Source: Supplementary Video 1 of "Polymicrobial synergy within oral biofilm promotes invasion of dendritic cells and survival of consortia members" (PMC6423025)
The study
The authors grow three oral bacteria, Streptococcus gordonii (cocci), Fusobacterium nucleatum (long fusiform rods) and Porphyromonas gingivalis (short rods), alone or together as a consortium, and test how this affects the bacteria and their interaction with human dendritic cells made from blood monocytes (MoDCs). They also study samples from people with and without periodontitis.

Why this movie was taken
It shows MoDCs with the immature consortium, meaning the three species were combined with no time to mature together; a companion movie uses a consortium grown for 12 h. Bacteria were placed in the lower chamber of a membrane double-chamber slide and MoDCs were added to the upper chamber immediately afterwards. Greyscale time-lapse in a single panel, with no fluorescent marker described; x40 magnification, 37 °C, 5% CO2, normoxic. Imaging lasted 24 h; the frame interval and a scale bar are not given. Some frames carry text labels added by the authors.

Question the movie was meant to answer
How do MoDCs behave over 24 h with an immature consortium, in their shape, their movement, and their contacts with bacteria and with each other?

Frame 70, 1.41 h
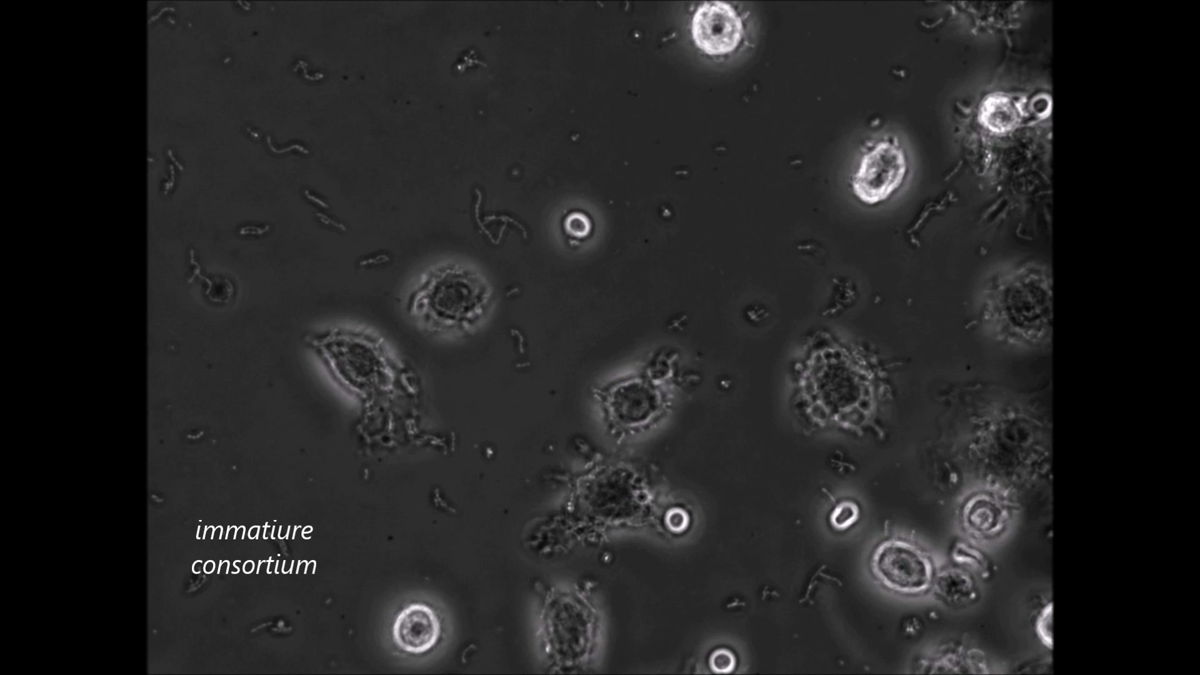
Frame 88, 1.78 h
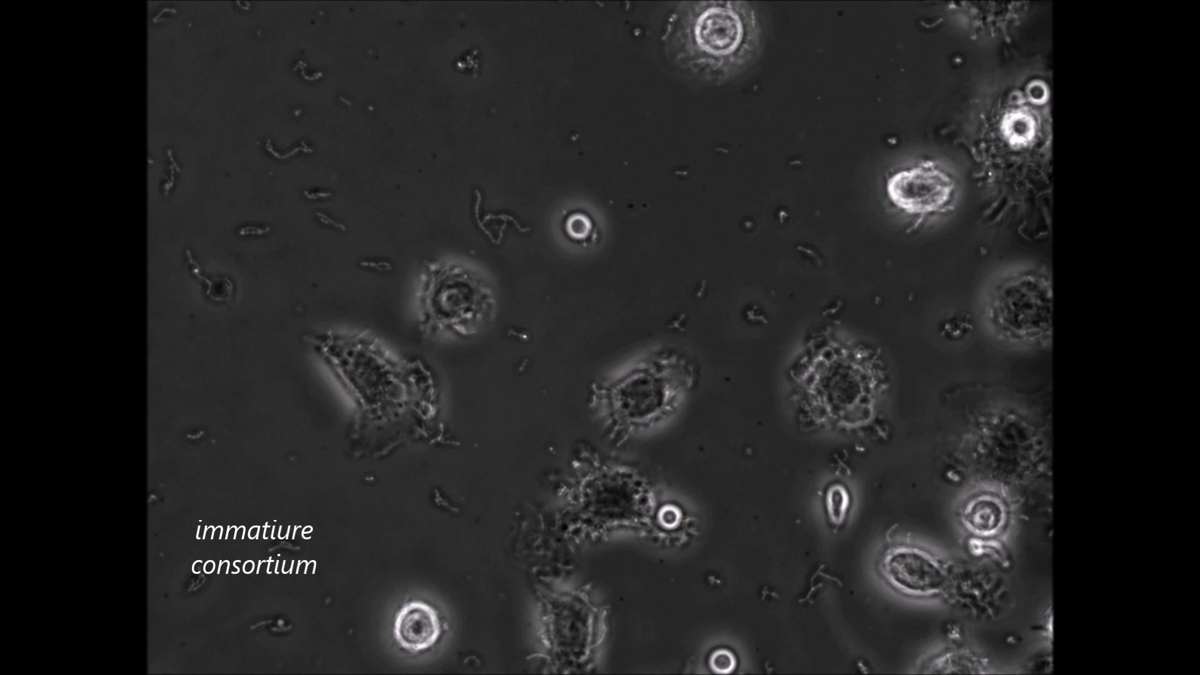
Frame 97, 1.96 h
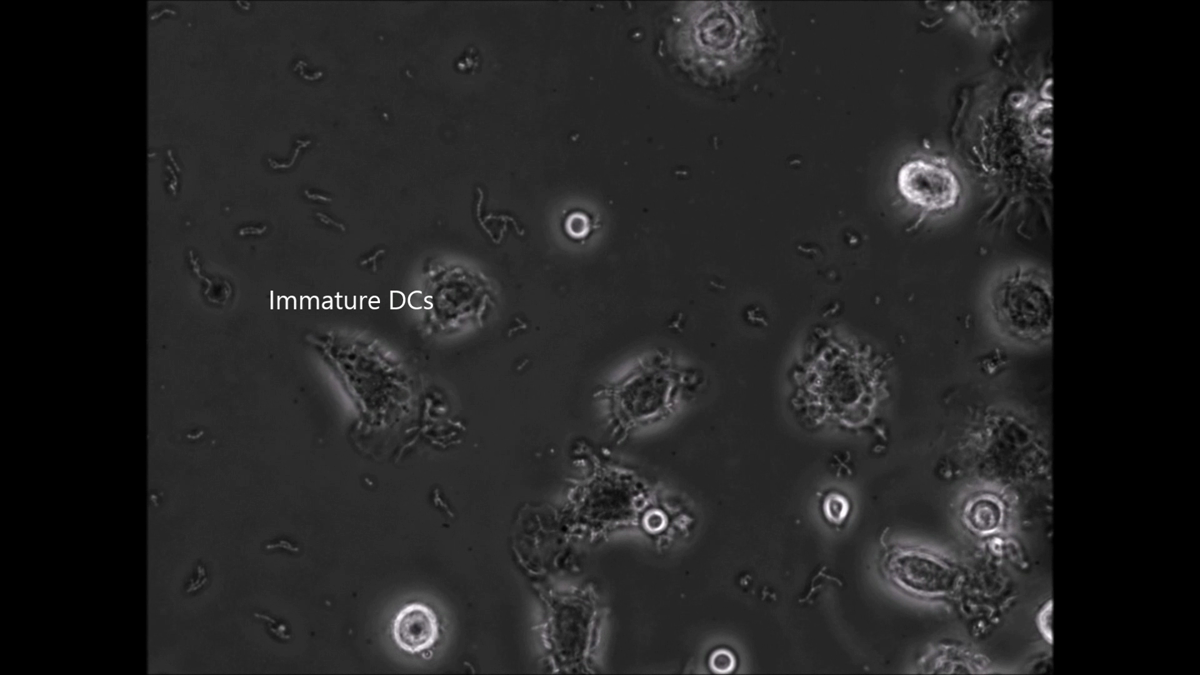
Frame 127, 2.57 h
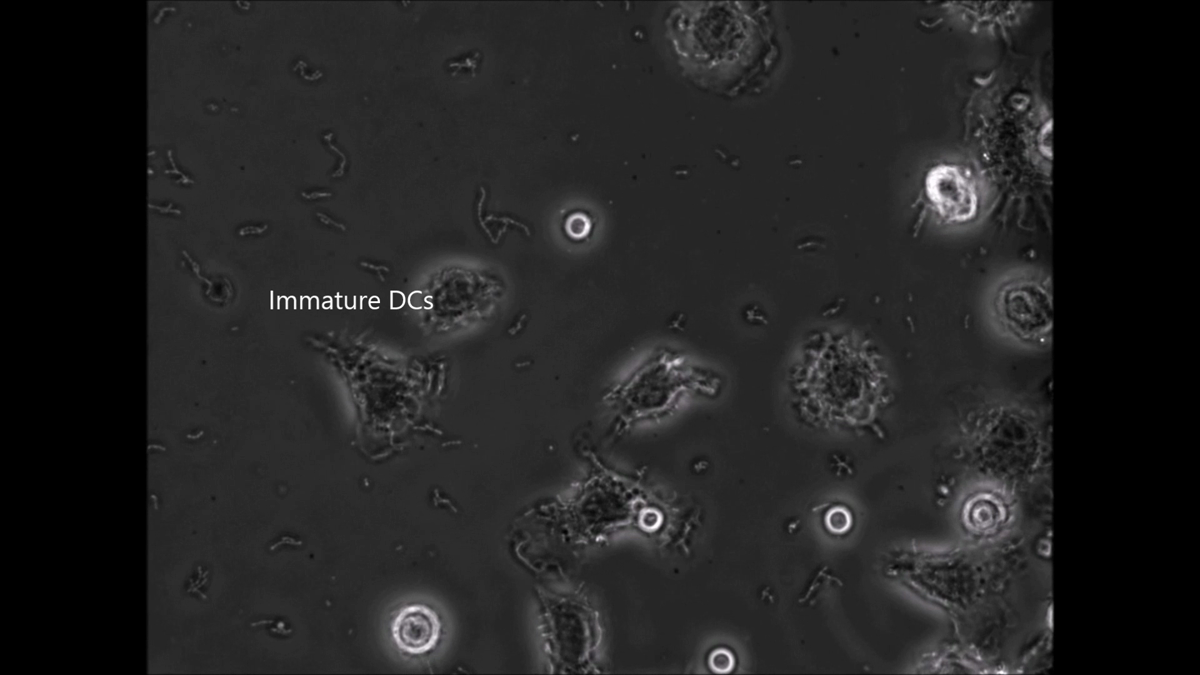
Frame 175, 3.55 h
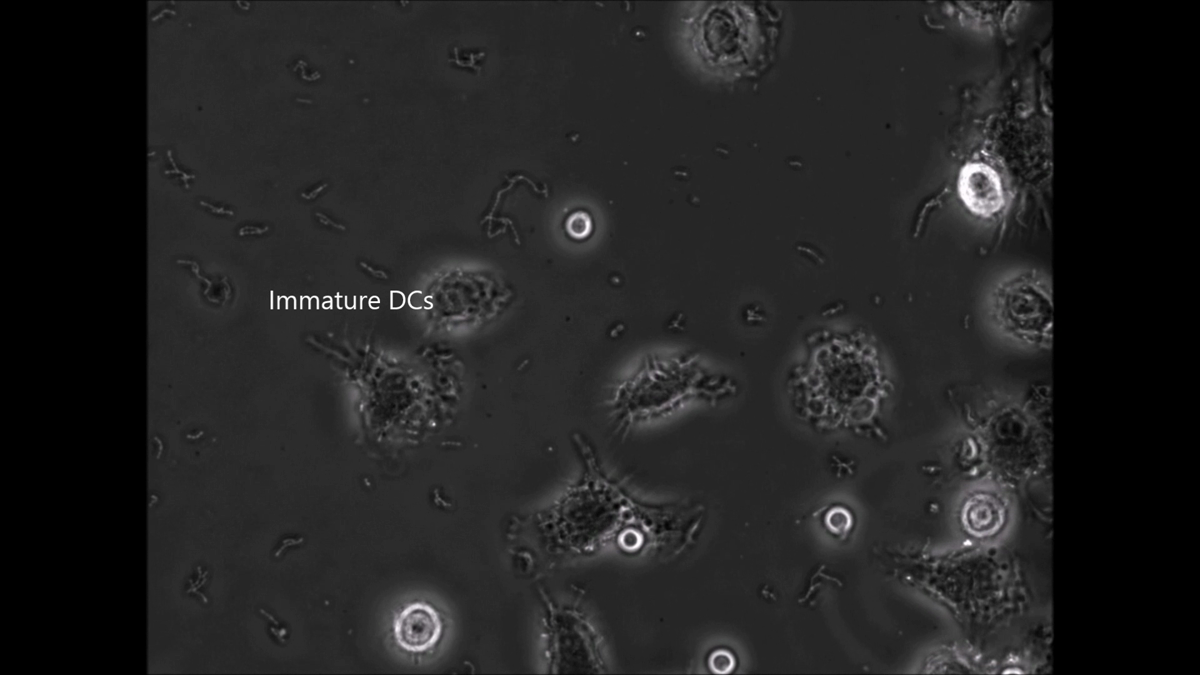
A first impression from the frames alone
A MoDC passes over a bacterial chain, and a chain of the same shape is still there afterwards. The frames show a bent chain in place from 0 h. The refractile MoDC overlaps it from about 1.6 h. When the cell moves on, a chain of very similar shape lies at the same spot by about 3.4 h and some of it remains to the end. The notes treated the overlap and the later anchored filament separately; together they suggest one chain was passed over without being taken or moved. Two readings differ greatly. The chain may be firmly stuck and not recognised by the phagocyte, or it may lie on the other face of the chamber membrane. The second would mean that many apparent contacts in this movie are not contacts.

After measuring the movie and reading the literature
Immune cell tears away half a bacterial cluster
A bacterial chain that an immune cell brushed past stayed stuck in place for hours, until another immune-cell edge touched it and pulled off about half, which indicates that cell and bacteria really met, although untouched clusters sometimes break up too.

The first reader asked whether a bent bacterial chain was passed over by a dendritic cell and left in place, and whether the bacteria might lie beyond the cells' reach. What cannot be tested comes first: there is no z-stack, no label and no bacteria-only movie, so membrane face, species, ingestion and the rate of spontaneous breakage are not measured directly.

The chain is one continuous object. During the overlap by the bright, compact cell (about 1.5 to 3.2 h) its lower-left end stays in view and its tip ends up about 5 pixels from its start, with short gaps bridged by eye. The cell covers only the bend and upper arm. The chain is nudged, not taken: the lower arm turns by roughly 15 to 20 degrees and a thin strand links cell and chain as the cell leaves.

At about 12 h a ruffle from the neighbouring spread cell touches the upper arm. In one frame the chain is open as two strands, one stretched to the ruffle; in the next sampled frame that strand hangs from the cell and a thin forked strand remains. The ridge signal drops by about 53%. The residue stays to the end. A second chain loses 44% when a ruffle grips and breaks it, and its remainder also stays. So 2 of 5 groups contacted by these cells were partly removed; the other three are gone or hidden.

One count goes against a simple story. Of nine groups that no dendritic cell touched, two vanished, one halved and one lost a piece. Bacteria can come loose unaided, so I do not claim that contact raises the rate of loss. For the two chains, the images of pulling carry the argument.

A chain on the far side of a membrane could hardly be opened and half carried away. For these two chains contact is therefore real, although the Methods place the partners in separate chambers; the rest of the field is untested. 'Firmly stuck' fits the residue; 'not recognised' could at most describe the first cell. Whether the strand was eaten cannot be seen. The companion movie cannot test any of this.

The paper reports capture and uptake in general, and none of its six figures plots the movie. Macrophages are known to lift stuck bacteria when a broad edge arrives and to engulf long bacteria incompletely. This is an ordinary case of that kind in human dendritic cells.

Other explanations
1. Chain on the other face of the membrane, so contact is only apparent. For: Methods put bacteria in the lower and MoDCs in the upper chamber. Against: strand stretched to a ruffle and carried about 30 px; second chain gripped, broken, later caught on a retraction fibre. About 4% for this chain; the rest of the field was not tested.
2. Original taken, another filament or retraction fibre left in its place. Against: lower end in view throughout, tip tracked. About 2%.
3. Spontaneous breakage that happened to coincide with contact. For: 4 of 9 untouched groups lost material, one by the same halving within one sampled interval. Against: at frame 591 the strand runs to the ruffle and next hangs from it; the second chain breaks in the ruffle's grip. Prior loosening before the pull is possible. About 6% as a full account.
4. Focus or display step. Controls change by 3% or less. About 1%.
5. As an account of the first pass only: cell did not recognise the chain, versus was too compact or was dying, versus could not dislodge it. Not distinguishable here; non-recognition about 30%.

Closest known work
Nearest: PMC3791455 (opened by passages): macrophages lift surface-bound E. coli by filopodium hook plus lamellipodium shovel; filopodial contact alone did not displace bacteria in any of its movies. Same: stuck bacteria come off when a broad edge arrives. Differs: mouse macrophage line, single E. coli on mannosylated glass, known FimH-CD48 bond, full pick-up. Left as new: human MoDCs, oral bacterial bundles, and a strand pulled off while the rest stays, in 2 chains of one movie.
PMC11410268 (opened by passages): THP-1 macrophages engulf filamentous E. coli less completely than rods, with more partial engulfment. Same: long bacteria handled incompletely. Differs: wrapping of one filament, not loss of a strand from a bundle.
PMC3716708 (opened by passages): phase-contrast counts of adhering staphylococci removed by phagocytes. Same: clearance from a surface, followed in phase contrast. Differs: population rates, cocci, no MoDC.
PMC6423025 (source, opened by passages): MoDC capture and uptake, no single-chain account found.

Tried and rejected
A first ridge threshold suggested near-doubling after the first contact; connected tracing cut it to +22-36%, so gain of material is not claimed. Ridge tip position failed in the cell halo and was replaced by local tracking. Swept-ground clearing in the companion movie gave 0.8-1.65 against 1.27-1.34 on unswept ground, but the measure did not reliably pick out a visibly bare patch and controls fluctuated; not counted. The swept mask of the main movie includes captions and debris, so contact flags in the survey were corrected by eye: group 2 is flagged 100% and group 12 18% though no MoDC reaches them. Group 3 lies beside a small bead and was left out of both counts. My earlier claim that loss goes with contact while controls stay flat was narrowed after the survey found losses without contact.

